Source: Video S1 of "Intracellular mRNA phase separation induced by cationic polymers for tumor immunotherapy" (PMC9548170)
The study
The authors add positively charged polymers (PEI and two modified dextrans) to mouse 4T1 breast cancer cells and to purified RNA, and study how the polymers interact with RNA and affect the cells and tumours.

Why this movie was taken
It follows cultured cells, presumably 4T1, treated with PEI, by confocal microscopy. It is a single colour-merged panel. The colours are not explained for the movie. From the paper's stains, green is probably RNA (SYTO RNAselect Green), red probably lysosomes (LysoTracker Red), blue probably a nuclear stain and magenta possibly Cy5-labelled PEI; the paper also shows the Cy5 polymer in red elsewhere, so red and magenta are uncertain. White would be overlap of channels. A red arrow is drawn on the frames. 45 frames; no clock is printed, and the frame interval and total duration are not stated. Scale bar 5 µm.

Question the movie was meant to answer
What happens over time to the RNA signal and the other labelled signals inside PEI-treated cells, and where do they lie relative to each other?

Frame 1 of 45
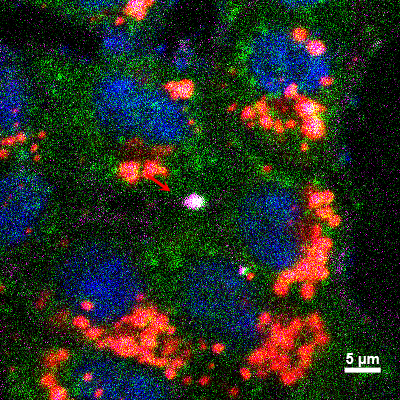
These are probably 4T1 breast cancer cells packed as neighbours, whose RNA lies mostly in the cytoplasm, in ribosomes and messages, while acidic lysosomes digest what the cells take up. PEI is densely positively charged, so it binds both the anionic cell surface and RNA's phosphate backbone. Cells usually engulf it into endosomes that mature toward lysosomes; its amines can buffer acid, and some polymer may escape into the cytosol. The experiment asks whether polymer that gets out gathers RNA, and where.

At this point the lysosomes still hold acid: the probable LysoTracker signal fills discrete, crowded vesicles clustered beside the nuclei, as expected where microtubules gather them. Many also carry probable Cy5-PEI signal, consistent with uptake by endocytosis, though bleed-through could contribute. The probable RNA stain is spread diffusely through the cytoplasm. The exception is the arrowed body, about 3 µm across and lying apart from the lysosome clusters, where RNA and polymer signals appear to coincide. A smaller one, next to a single lysosome, looks similar. These may be PEI–RNA condensates, but could also be complexes at the cell surface or inside a vesicle; saturation at the larger body means LysoTracker there cannot be excluded.

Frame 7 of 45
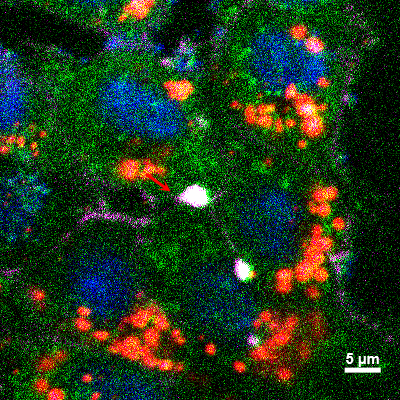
PEI is probably still arriving at the cell surfaces and gathering RNA there. Over the first three frames polymer signal rises in the cell-free gap as well as along cell outlines, as if free polymer were spreading through the medium and binding anionic membranes. The arrowed body enlarges to roughly 4 µm, and the smaller one grows from about 1 to 2–3 µm; most of this growth comes early, then slows. A thin polymer strand runs between the two bodies, apparently along a cell–cell border. That favours complexes at or near the cleft over free cytosolic condensates, though membrane damage there could let PEI meet cellular RNA. The cytoplasmic RNA stain shows no obvious depletion, so the RNA's source is unresolved.

Fainter mixed spots emerge elsewhere, including one beside the lower lysosome cluster. Most lysosomes stay bright and discrete, so no general loss of acidity accompanies growth; the lower cluster's dimming could be movement out of focus. The polymer-like tint of the lysosomes halves at frame 5, but signal in the cell-free gap drops in the same frame, so this is a detection or display step. It tells us nothing about uptake, and both endocytosed polymer and bleed-through remain possible.

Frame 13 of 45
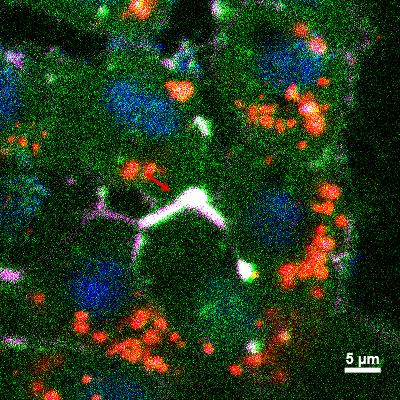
PEI is probably now spreading along the narrow cleft between cells and gathering RNA as it goes. The arrowed body sends out two arms that follow the curved upper border of the cell below, together about 14 µm long. They appear within about two frames and then thicken. Probable polymer signal lines the border first and turns white later, so binding seems to precede RNA accumulation. Another branch starts down the adjoining border, and a separate rod brightens above, while the smaller body barely grows. Slight channel offset makes the differently tinted edges unreliable as layers.

The earlier lack of depletion no longer holds for the cell below: its cytoplasmic RNA stain fades as the arms form, then signal rises over its nucleus. PEI may have breached its membrane and drawn RNA to the border, with dye redistributing into the nucleus; focal drift could contribute. The lysosome cluster beside that nucleus breaks into fewer spots amid diffuse haze, suggesting lost acidity or defocus. Most other clusters stay bright, so injury appears local.

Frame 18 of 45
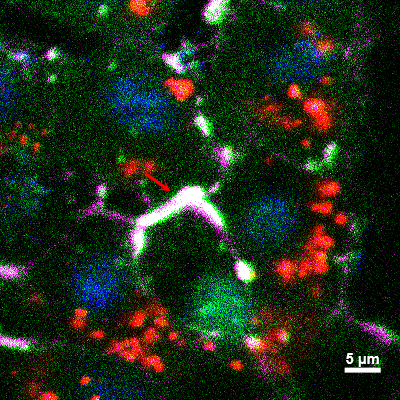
The polymer–RNA network now extends to more cell borders, and RNA dye is reaching several nuclei. Above the arrowed body, a node brightens abruptly on the border shared with the rod, and a polymer-rich strand then joins it to the body. PEI therefore probably loads clefts at several sites that merge, rather than only creeping outward from one source. The branch descending from the left arm turns from polymer-rich to white, though here polymer leads RNA signal by only about one frame.

RNA dye roughly doubles over the lower cell's nucleus and, from a much fainter start, over the right-hand and lower-left nuclei. Dye entering these cells or moving onto nuclear nucleic acid could explain this. Cytoplasmic stain drops by about a third in a single frame, but so does signal in the cell-free gap, so that drop is a detection or display change rather than RNA loss. The right-hand cell's cytoplasm dims no more than its neighbours', so its RNA loss is not shown. Most nuclear profiles also narrow, by roughly 10–25%. Chromatin condensation could do this, but the upper-right lysosomes blur into haze at the same time, so the focal plane may be leaving the nuclei's widest level. The right-hand lysosomes stay bright and discrete. With three nuclei gaining dye, my "local" injury reading now looks too narrow.

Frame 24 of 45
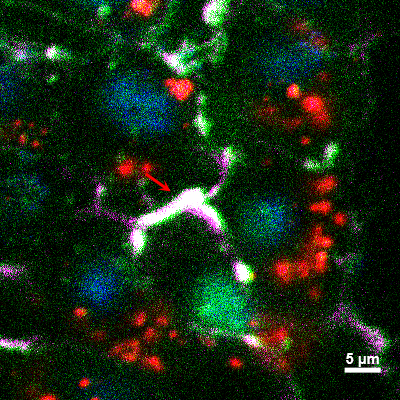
The network around the arrowed body has nearly stopped growing: its body and arms keep their outline, which suggests that accessible RNA, free polymer or binding sites there are running low, although saturation would hide further loading. Thin polymer-rich strands at the left and toward the smaller body fade rather than turn white, so polymer binding does not always lead to RNA accumulation; polymer may be redistributing, or the strands may be leaving focus. Accumulation continues elsewhere: at the top, a patch widens into a looped, RNA-rich mesh, perhaps ruffled or blebbing membrane loaded with complexes, and an oblique border at the lower right gains both polymer and RNA.

RNA dye over the lower cell's nucleus rises until about frame 21 and then levels off, partly because its brightest points saturate, while the right-hand nucleus keeps gaining, by nearly half. This continued gain supports dye entry or redistribution to nuclear nucleic acid, though not RNA import specifically.

Lysosomes thin out in the lower-left and upper-right clusters, while the right-hand column largely persists. The pair beside the arrow all but vanishes and returns one frame later, just as the large upper-left nucleus regains its width. That points to a slip of focus, showing that movement or focus can mimic acidity loss.

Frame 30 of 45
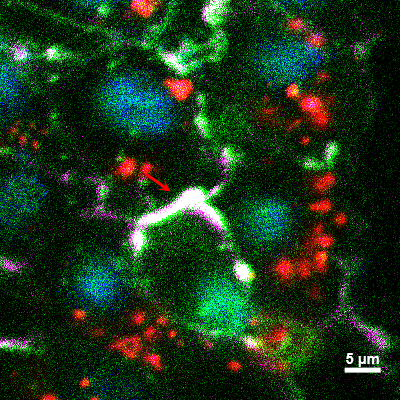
Polymer–RNA assembly around the arrowed body has mostly plateaued, while the change moves to the nuclei. Nuclear stain strengthens in nearly every cell, and RNA-dye signal now also rises over nuclei that had shown little, including the large one at upper left. Damaged membranes could be admitting more dye, or dye freed from cytoplasmic RNA could be binding nuclear nucleic acid. Condensing chromatin can also brighten Hoechst-type stains (PMC8184882). The nuclear profiles widen little, so a shift of focus toward their middles explains only part of it. The lower cell's nucleus, which gained RNA dye first, adds little more, although saturation hides some gain.

From frame 27, RNA dye returns to the lower cell's cytoplasm, nearly doubling, and in step it more than doubles in the hazy region around the few remaining lysosomes beside that nucleus. LysoTracker haze there stays level, so this is probably cytoplasm of the same cell taking up stain rather than lysosomes leaking. Its earlier depletion is therefore less certain, or reversible. The strand toward the smaller body also gains RNA signal, so assembly there has not quite ended. The uppermost-right lysosomes brighten again, so I withdraw their earlier thinning as evidence of lost acidity. At the right, polymer marks more of a cell border without much RNA.

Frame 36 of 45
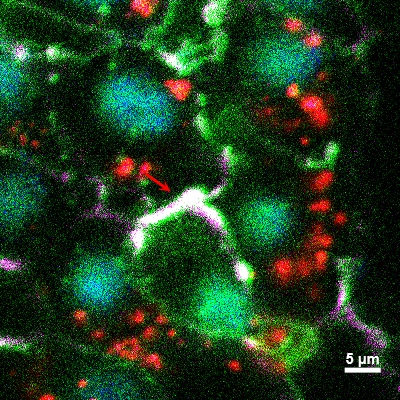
RNA dye is now building up in most nuclei, while the lower cell's, which filled first and is partly saturated, changes little. Nuclei that showed mainly nuclear stain, including the large upper-left one, shift steadily toward a mixed signal without clear enlargement. A focus shift alone explains that changing ratio poorly, so dye entry or redistribution gains weight. RNASelect typically highlights nucleoli; here the signal is diffuse, suggesting binding to DNA or dispersed nuclear RNA, not necessarily imported RNA.

The arrowed network holds its plateau, but the right-hand border I described as polymer without much RNA now loads both along its upright stretch. Polymer and RNA signal climb there almost together, mostly early in this interval, over a faint polymer line that was already present. Its oblique limb stays polymer-rich. PEI and RNA may therefore arrive as ready-formed complexes, or RNA may be captured as soon as more polymer binds. The plateau is local, and both are still available elsewhere.

Beside the lower nucleus, the hazy region gains more RNA dye and a clearer edge around its remaining lysosomes, as stained cytoplasm or a bleb would. The right-hand lysosome column stays discrete, so many lysosomes remain acidic as nuclear staining rises.

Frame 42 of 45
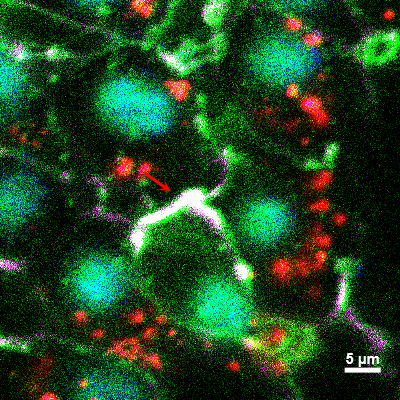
A cell at the upper right is probably pushing out a bleb, or a swollen piece of one is drifting into the focal plane. An RNA-dye-rich ring about 6 µm across, with a dark centre and cut by the edge of the field, emerges faintly, closes within a few frames, then brightens strongly. It keeps rising while neighbouring nuclei briefly dim, so overall brightness does not explain it. Blebs typically form where membrane detaches from weakened cortex, and PEI injury could cause that. The ring sits beside a polymer-marked border. At first it carries almost no polymer itself, so RNA dye can concentrate without visible PEI; by the end of the interval its outer rim is picking up polymer signal. It also makes blebbing more plausible for the looped mesh at the top.

After that dip, most nuclei end brighter in both nuclear stain and RNA dye, the large upper-left one most clearly. This fits continued dye entry, though at frame 42 cytoplasm, lysosomes and the polymer network brighten too, so part of that jump is shared brightness or focus. The arrowed network holds its plateau, and the right-hand lysosomes stay discrete and acidic, so no widespread lysosomal rupture accompanies these changes.

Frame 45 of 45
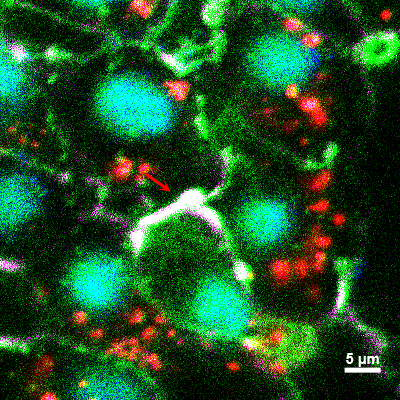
Nuclei are still gaining stain as the movie ends, while the arrowed polymer–RNA network stays at its plateau. The gain occurs without clear nuclear enlargement. In the large upper-left, lower and right-hand nuclei the mix seems to shift from RNA dye toward nuclear stain, but RNA dye there is near saturation and can rise little further on display. The dimmer nucleus at the left edge, which is much less saturated, gains both. Continued dye entry through injured membranes would fit. The rest of the field brightens as well, though lysosomes and the polymer network do so much less than nuclear stain, so a brightness or focus change explains only part.

The ring at the upper right thickens, and polymer signal strengthens along its outer rim. RNA dye came first there, the reverse of the arms around the arrowed body, perhaps because PEI coats an already formed bleb. Channel offset could exaggerate the rim.

Most lysosomes remain discrete and acidic, apart from the network. The strongest RNA–polymer overlap therefore lies along cell borders, though whether inside or outside the membrane remains unresolved.

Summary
PEI, a dense polycation, binds anionic membranes and RNA's phosphate backbone. Here, if the stains are as presumed, it gathered RNA mainly along borders between probable 4T1 cells rather than in lysosomes. At frame 1, RNA stain filled the cytoplasm, acidic lysosomes clustered beside nuclei, and the arrowed body was about 3 µm across. By frame 13 it had sent arms along the border of the cell below. Polymer marked the arms about a frame before RNA signal filled them; elsewhere the two rose together or RNA came first. The lower cell's cytoplasmic RNA stain faded as the arms formed and its nucleus then gained dye, but its cytoplasm brightened again from frame 27. By frame 24 the arrowed network had largely stopped growing, while assembly continued elsewhere. Nuclear profiles narrowed until about frame 21, through condensation or a drift of focus. From frames 24 to 45, nuclear stain and RNA dye rose in most nuclei, probably because dye entered injured cells or redistributed, though shared brightness or focus changes contributed. An RNA-dye-rich ring, probably a bleb, appeared between frames 36 and 42. Many lysosomes stayed discrete and acidic throughout.

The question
The movie answers this partly. Probable RNA signal concentrates in bright structures overlapping polymer along cell borders (frames 1–24), then increasingly appears over nuclei (frames 13–45). Whether cytoplasmic RNA is the source is less sure: only the lower cell fades clearly more than its neighbours, and the field-wide drop at frame 14 also affects cell-free space, so it is not RNA loss. Lysosomes lie mostly apart from these structures; some clusters thin, but focus shifts prevent a firm reading of acidity loss. The arrowed body stays saturated with both signals to the end, whereas in the companion movies with two modified dextrans the arrowed bodies fade almost completely. PEI–RNA assemblies therefore seem the more durable, from one movie each. Unconfirmed channel identities, saturation, possible bleed-through and the single focal plane leave open whether the complexes lie inside or outside cells. Without an untreated control, PEI's causal role is not shown, and without timing, rates cannot be given.

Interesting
First, nuclei gain RNA dye at different times, the lower cell's before its neighbours' (frames 12–36). This could reflect staggered membrane injury. I am fairly confident of the order, less of the cause. An impermeant dye such as propidium iodide, added during z-stack imaging, would test injury and show whether nuclei really shrink; RNase and DNase treatment after fixation would identify what the nuclear dye binds.

Second, polymer and RNA do not load in one fixed order. Polymer leads by about a frame in the arms (frames 9–13), both rise together on the right-hand upright border (frames 31–34), and the left strands and oblique right-hand limb stay polymer-rich. RNA supply, rather than PEI binding, may limit assembly at some sites. Confidence is moderate to low, since the order depends on how sensitively each signal is displayed. Adding labelled RNA outside the cells, or extracellular RNase, would test supply and whether the RNA is exposed; a membrane marker would locate it.

Third, the upper-right ring gains RNA dye two to four frames before polymer, reversing the order in the arms (frames 37–45). PEI may coat a bleb that already holds RNA. I am confident of the ring but unsure it is a bleb, as it could have drifted into focus. Membrane-labelled z-stacks and blebbistatin, which inhibits myosin II, would test this.

